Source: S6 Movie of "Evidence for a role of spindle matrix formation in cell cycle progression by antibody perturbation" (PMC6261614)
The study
The authors film fluorescently tagged cell cycle proteins in living syncytial Drosophila embryos, in which many nuclei divide in a shared cytoplasm. They compare untreated embryos with embryos injected with colchicine, which depolymerises microtubules, or with an antibody against the nuclear protein Chromator.

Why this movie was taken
It is the colchicine condition for Cyclin B, a mitotic cyclin that works with Cdk1. The embryo expresses Cyclin-B-GFP (green) and the histone H2Av-RFP (red, marks chromosomes) and was injected with colchicine (about 100-200 pl of 1 mg/ml). Three panels show the same field: merge on the left, Cyclin-B-GFP alone in the middle, H2Av-RFP alone on the right. Confocal time-lapse, 63x objective; 60 frames, about 5 s apart (worked out from the printed clock), from 0 to 4 min 55 s. Time zero is the start of the sequence; the delay since injection is not stated. No scale bar is given, and it is not stated whether frames are single planes or projections.

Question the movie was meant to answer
Where is Cyclin B relative to the nuclei and chromosomes when microtubules are depolymerised, and does its distribution or level change over time?

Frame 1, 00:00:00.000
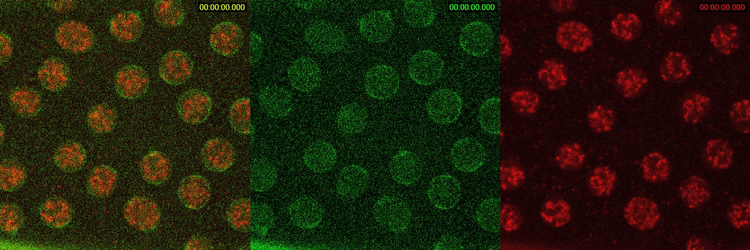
These nuclei share one cytoplasm beneath the surface of a syncytial *Drosophila* embryo, where they divide nearly in step without cell membranes between them. Cyclin B activates Cdk1, which drives chromosome condensation and entry into mitosis; the complex is then shut off when the APC/C marks Cyclin B for destruction. From other work, Cyclin B is largely cytoplasmic in interphase, enters nuclei around prophase, and associates with centrosomes and spindle microtubules. Flies divide semi-closed, so remnants of the envelope and a surrounding spindle envelope persist after nuclear pores open. Colchicine removes the microtubules, testing which parts of Cyclin B's localisation need them, and whether unattached kinetochores, through the spindle checkpoint, keep it from being degraded.

The nuclei now look to be in prophase. H2Av-RFP is gathered into coarse clumps and short threads, so chromatin is condensing, yet it still fills round territories. Cyclin-B-GFP is about 1.8 times brighter in nuclei than in cytoplasm and forms a thin rim around many of them, which places it at or near the nuclear envelope. The rim does not show that the envelope is sealed: in the same study's untreated embryo, it persists after 70 kDa dextran has entered the nuclei. Within nuclei Cyclin B is diffuse and does not trace the chromatin. No spindle or clear centrosomal Cyclin B is visible, but one early frame cannot credit that to colchicine.

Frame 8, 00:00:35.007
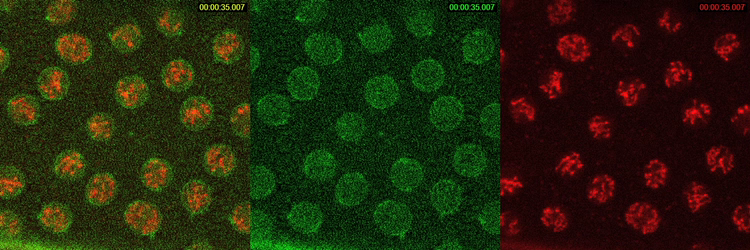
The nuclei are moving through prophase towards prometaphase as Cdk1-driven condensation compacts their chromosomes. H2Av-RFP sharpens from coarse clumps into separate, thicker threads within about 20 s. In several nuclei the threads then draw together to one side, leaving chromatin-free nucleoplasm. The largest nucleus near the top lags, with its chromatin still spread through its full area, so the near-synchrony is imperfect.

Cyclin-B-GFP stays in the full round nuclear territory even where chromatin has pulled away, so its enrichment does not depend on chromatin. Nuclei and cytoplasm brighten together by about a third, leaving their ratio near 1.75, so this is not clear evidence of extra import. The rim stays distinct and is at its strongest around 0:15-0:25. Between the threads the H2Av haze falls, which fits either soluble histone escaping as pores open or more chromatin being packed into threads. Some territories gain a small pointed, Cyclin-B-bright corner, probably at a centrosome or a local envelope distortion; no marker here distinguishes them. No spindle forms, but it is still early to blame colchicine, and there is no sign yet of Cyclin B destruction.

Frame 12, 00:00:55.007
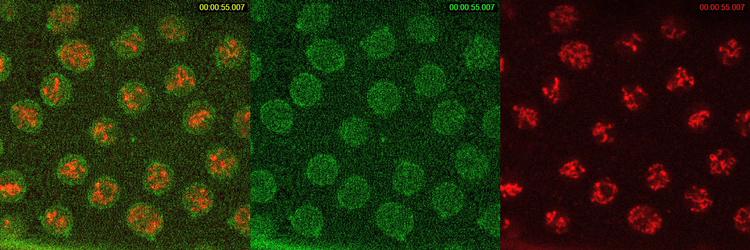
The nuclei continue to compact their chromosomes without organising them, as expected if Cdk1-driven condensation proceeds with no spindle to position the products. In most nuclei the H2Av-RFP threads shorten, thicken and draw into irregular clusters, leaving gaps of clear nucleoplasm; no metaphase plate forms. Condensation and release from the envelope could explain this clustering without microtubule pulling, though some chromatin may simply have left the focal plane, as in the dimming upper nucleus. The two largest nuclei, near the top and the bottom, keep a network of threads across their full area, so both probably lag; extra DNA is one possible reason.

Cyclin-B-GFP still fills each rounded territory, including the chromatin-free parts, with no obvious loss, so bulk destruction has not begun. Its rim is starting to fade but is still brighter than the interior, and the edge remains sharp, so some boundary or retaining matrix persists. The pointed corners on several nuclei, and one small cytoplasmic spot, last through the interval and are therefore real structures, possibly centrosomes.

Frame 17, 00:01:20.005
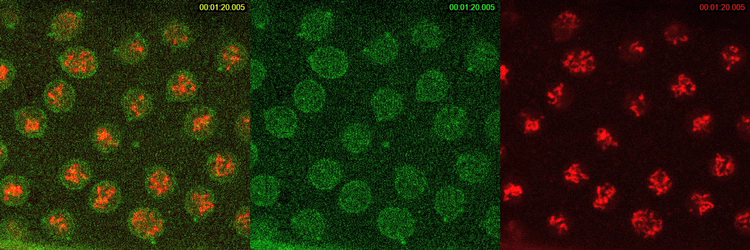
The nuclei keep compacting their chromosomes and now hold them in a prometaphase-like state without alignment. In the smaller nuclei H2Av-RFP threads gather into tighter, brighter clumps with a few projecting arms, while the two largest resolve into shorter, thicker segments that stay spread out, so they are condensing too. No plate or sister separation appears, which fits missing microtubule forces but could still simply be early. Chromatin dims midway and then returns in most nuclei, so that dip is a focal change, not decondensation.

Cyclin-B-GFP still fills the round territories around these clumps, with no sustained loss and no chromosome-shaped enrichment. The rim continues to fade but remains on many nuclei. In the study's untreated embryo it also fades as the spindle forms, so its loss here shows that this step of envelope remodelling does not need microtubules. During the dip, more Cyclin B dots show beside nuclei, often at their margins; their different depth from the chromatin strengthens, without proving, the idea that they are centrosomes. If so, some centrosomal Cyclin B does not need an intact spindle.

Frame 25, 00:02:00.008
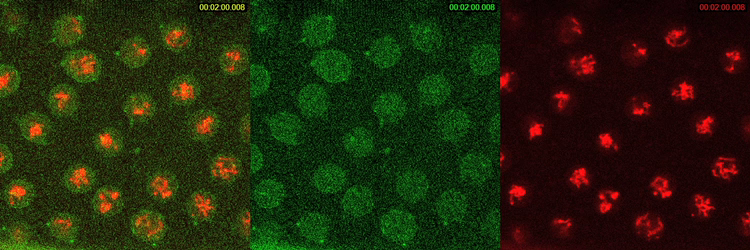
The nuclei stay in a prometaphase-like state: their chromosomes compact further but still neither align nor separate. In the smaller nuclei, H2Av-RFP ends in denser, often off-centre clumps. The large upper nucleus, which had lagged, now draws its separate segments together, while the large lower one keeps gaps between them. With no spindle forming and Cyclin B still present, the lack of progress fits a checkpoint hold, though two minutes is too short to show arrest.

The Cyclin-B-GFP rim disappears over this interval, ending no brighter than the interior, while the protein still fills territories well beyond the chromatin at an unchanged ratio to the cytoplasm. Envelope-bound Cyclin B has therefore gone without emptying the nuclear region. Faint foci begin to recur at or beside the chromosomes in many nuclei, possibly the first binding at kinetochores.

Midway, chromatin dims while Cyclin B dots sharpen beside nuclei, then both reverse, repeating the earlier focal shift. The dots therefore sit at another depth, as centrosomes would. One lies in cytoplasm away from any nucleus, possibly a centrosome detached without microtubules to tether it.

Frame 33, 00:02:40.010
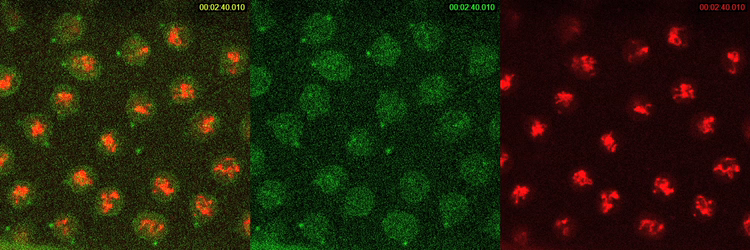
The nuclei stay in a prometaphase-like state, still without alignment or sister separation. H2Av-RFP arms fold into smoother, denser masses, and the large lower nucleus, previously spread out, now gathers its chromosomes into a coarse cluster. The upper nuclei dim, probably by leaving focus.

Cyclin-B-GFP begins to redistribute inwards. The rim is gone, several outlines turn fuzzy or angular, and the edge of each territory fades while the centre, where chromosomes lie, holds or brightens. Contrast with the cytoplasm does not fall, so this is no bulk destruction. Small Cyclin B foci now recur at or beside the chromosomes in most nuclei and show best over several frames together. In human cells, Cyclin B1 gathers at kinetochores lacking microtubules and supports checkpoint signalling there (PMC7298293, PMC6446853), so kinetochore binding is a good explanation.

Something still holds Cyclin B in the territory without a spindle, perhaps spindle-envelope or matrix remnants; the faint H2Av haze there could be soluble histone or chromatin out of focus. Cyclin B dots beside nuclei stand out more, and the detached one persists. Such dots have been brightest when chromatin dimmed, so depth may explain this better than accumulation.

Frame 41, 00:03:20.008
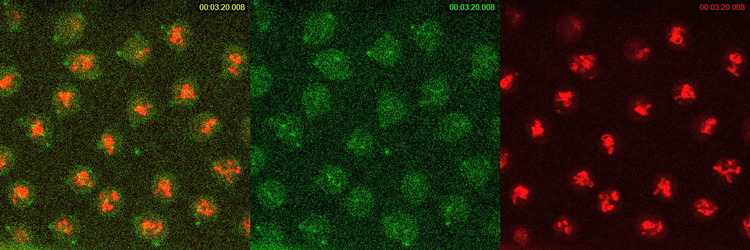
The nuclei remain in a prometaphase-like state, and their chromosomes stay in irregular clusters, some looping into small rings, with no plate or sister separation. Cyclin-B-GFP still fills the surrounding territories without clear loss, so the system continues to look like a checkpoint hold, with Cyclin B spared from bulk destruction.

Cyclin B keeps concentrating at the chromosomes. Foci within the territories brighten and recur in nearly every nucleus, mostly on or just beside the chromatin, often two or three in the focal plane. This placement fits unattached kinetochores, and the study's colchicine-treated embryo carrying Polo-GFP shows similar clustered foci inside its nuclei.

The territories are narrower, less round and softer-edged, and several taper toward a Cyclin B dot. The dots probably remain physically linked to the envelope or its remnants even without microtubules. Midway, several nuclei show two dots at separate points on their margin, as expected for a centrosome pair; the detached dot stays in place. The dots brighten as chromatin dims, then fade as it returns, so this again looks like a focal shift rather than accumulation.

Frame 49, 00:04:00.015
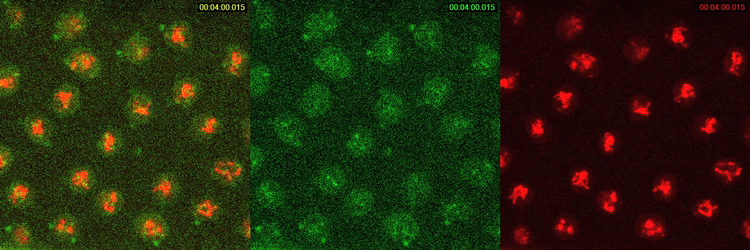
The nuclei stay held in a prometaphase-like state, and their chromosomes now hardly rearrange. In the H2Av-RFP channel, individual clusters keep the same projecting arms and small loops for the full 40 s, with only slight tightening or tilting. Such passive chromosomes are what missing microtubule forces would produce. The large nucleus at the side keeps its chromosomes in an open, ring-like arrangement, and no cluster forms a plate or separates sisters.

Cyclin-B-GFP still marks the territory around each cluster, without the abrupt loss expected from bulk destruction, so a checkpoint hold remains the likeliest reading. It now forms foci or short streaks at the chromatin in every well-placed nucleus, steady enough to be real and brighter than before, which makes kinetochore binding likely though no marker proves it. The territories keep narrowing and blurring at their edges. Their ratio to the cytoplasm slips only because the cytoplasm brightens; the excess over the cytoplasm does not shrink, so this is not evidence of slow destruction or bleaching. The probable centrosomes stay beside their nuclei, while the detached dot fades and returns before fading again, so its dimness now is not clear loss.

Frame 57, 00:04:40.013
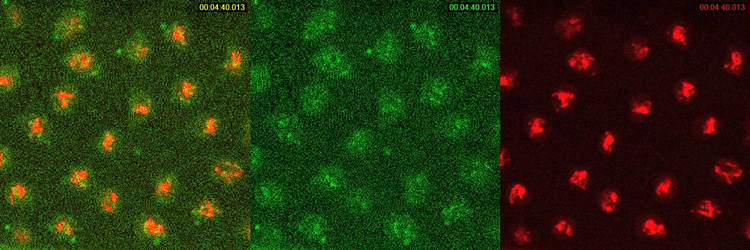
The nuclei remain in a prometaphase-like state. Their chromosomes are nearly static, with H2Av-RFP arms and loops recognisable throughout and only small tilts or tightening. The upper nuclei dim and then recover, so they shift in focus rather than decondense. After more than four minutes with neither plate nor sister separation, a checkpoint hold is more convincing.

Cyclin-B-GFP is now clearly heaped around the chromosomes: each territory is still wider than the chromatin, but its edges are ragged and signal falls off steadily from the centre. From other work, the spindle matrix contracts and coalesces around chromosomes when colchicine is added just before metaphase, because microtubules no longer stretch it (PMC4114980). A shrinking matrix that holds Cyclin B would fit this, though no matrix protein is labelled. The lower contrast at the edges comes with a brightening cytoplasm and no loss from the territories, so leakage from them cannot be its main source; rising Cyclin B or a changing focal depth could be.

Cyclin B foci persist at the chromatin in all the followed nuclei, as expected for kinetochores without microtubules. Some probable centrosomes, and the detached dot, also persist, so this Cyclin B does not need a spindle to remain there.

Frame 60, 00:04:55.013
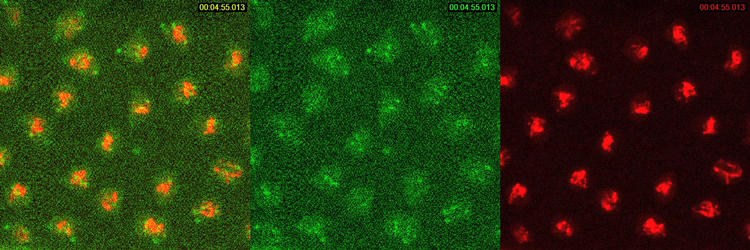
The nuclei do not visibly progress in these last 15 s and end the movie in the same prometaphase-like state. Their chromosomes stay in place, with the same H2Av-RFP arms, the small loop and the open ring of the large nucleus at the side recognisable in every frame, and no sisters separate.

Cyclin-B-GFP still marks each territory, brightest at the chromosomes. The cytoplasm brightens further, but the excess in the territories does not drop, so bulk destruction has not started. Foci or short streaks sit at the chromatin in nearly all nuclei, supporting kinetochore binding, though no kinetochore marker confirms it. Cyclin B also persists in a probable centrosome beside an upper nucleus, while the detached dot fades and returns.

Overall, the nuclear-territory, probable kinetochore and probable centrosomal pools of Cyclin B seem not to require a spindle. In the study's untreated embryo, Cyclin B begins to fall about three minutes after its rim is brightest and reaches the cytoplasmic level within about two more. Here nearly four and a half minutes have passed since that stage without such a fall, which favours a checkpoint hold, although embryos differ in timing and the movie ends too soon to prove arrest.

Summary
Nuclei in this syncytial embryo share one cytoplasm and enter mitosis nearly together as Cyclin B-Cdk1 drives chromosome condensation. Normally a spindle aligns the chromosomes, the checkpoint is satisfied and APC/C destroys Cyclin B.

At 0:00 the nuclei are in prophase: H2Av-RFP is clumped but fills round nuclei, and Cyclin-B-GFP is evenly enriched inside with a thin rim, strongest at 0:15-0:25. By 0:55 the chromosomes are thicker threads drawn into irregular clusters, while Cyclin B fills the whole nuclear territory. The largest nuclei lag, gathering their chromosomes by about 2:00-2:40. The rim is gone by about 2:00. From then on Cyclin B concentrates at the chromosomes: foci appear there in most nuclei by 2:40 and in all followed nuclei by about 3:30, while the territories shrink in radius by roughly a quarter. Cyclin B dots, probably centrosomes, show beside many nuclei.

From 4:00 to 4:55 the chromosomes barely rearrange, and neither plate nor sister separation appears. Cyclin B remains. This fits a checkpoint hold without microtubules, though arrest is unproven.

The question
The movie largely answers it. Cyclin B starts throughout the nucleus and at its rim (0:00), fills a territory wider than the condensing chromosomes (0:55), then heaps around them with foci on or beside the chromatin (2:40-4:55), probably kinetochores. It also occupies probable centrosomes, clearest around 3:00 and still present at 4:55.

The level in the territories does not collapse: total excess over the cytoplasm falls by about a fifth between 0:40 and 3:00, then stays flat. The lower contrast at the end comes from a brightening cytoplasm, whose cause (more Cyclin B or focal depth) is open. In the study's untreated embryo, Cyclin B begins to fall about three minutes after its rim peaks; here nearly four and a half minutes pass without that. Microtubule loss itself is not shown, and different embryos may differ in timing.

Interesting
1. Cyclin B stays concentrated after the rim goes, and its territory contracts around the chromosomes (2:40-4:55). A simple barrier is an unlikely cause: in the study's untreated embryo Cyclin B stays enriched after 70 kDa dextran has entered nuclei, and with colchicine dextran also enters while the surrounding Pdi-labelled membrane stays. A spindle matrix that contracts with colchicine (PMC4114980) could hold it. The contraction is clear, the cause likely but unlabelled. Filming Cyclin B with Chromator, and photobleaching Cyclin B, would test this.

2. Cyclin B foci build up at chromosomes without microtubules (from about 2:00). In human cells, Cyclin B1 binds unattached kinetochores and supports the checkpoint there (PMC7298293, PMC6446853), so the same pool may help sustain the hold. The foci are real; their identity is likely. A kinetochore marker, and a *mad1* or *mps1* mutant, would decide.

3. One Cyclin B dot lies in cytoplasm about a nuclear radius beyond the nearest nucleus (0:55, 2:40, faintly at 4:00-4:55). It could be a centrosome detached from its nucleus, or left by a nucleus that sank inward, holding Cyclin B independently. The dot is real; its identity is moderately likely. A centrosomin or Sas-6 marker with deeper z-stacks would decide.

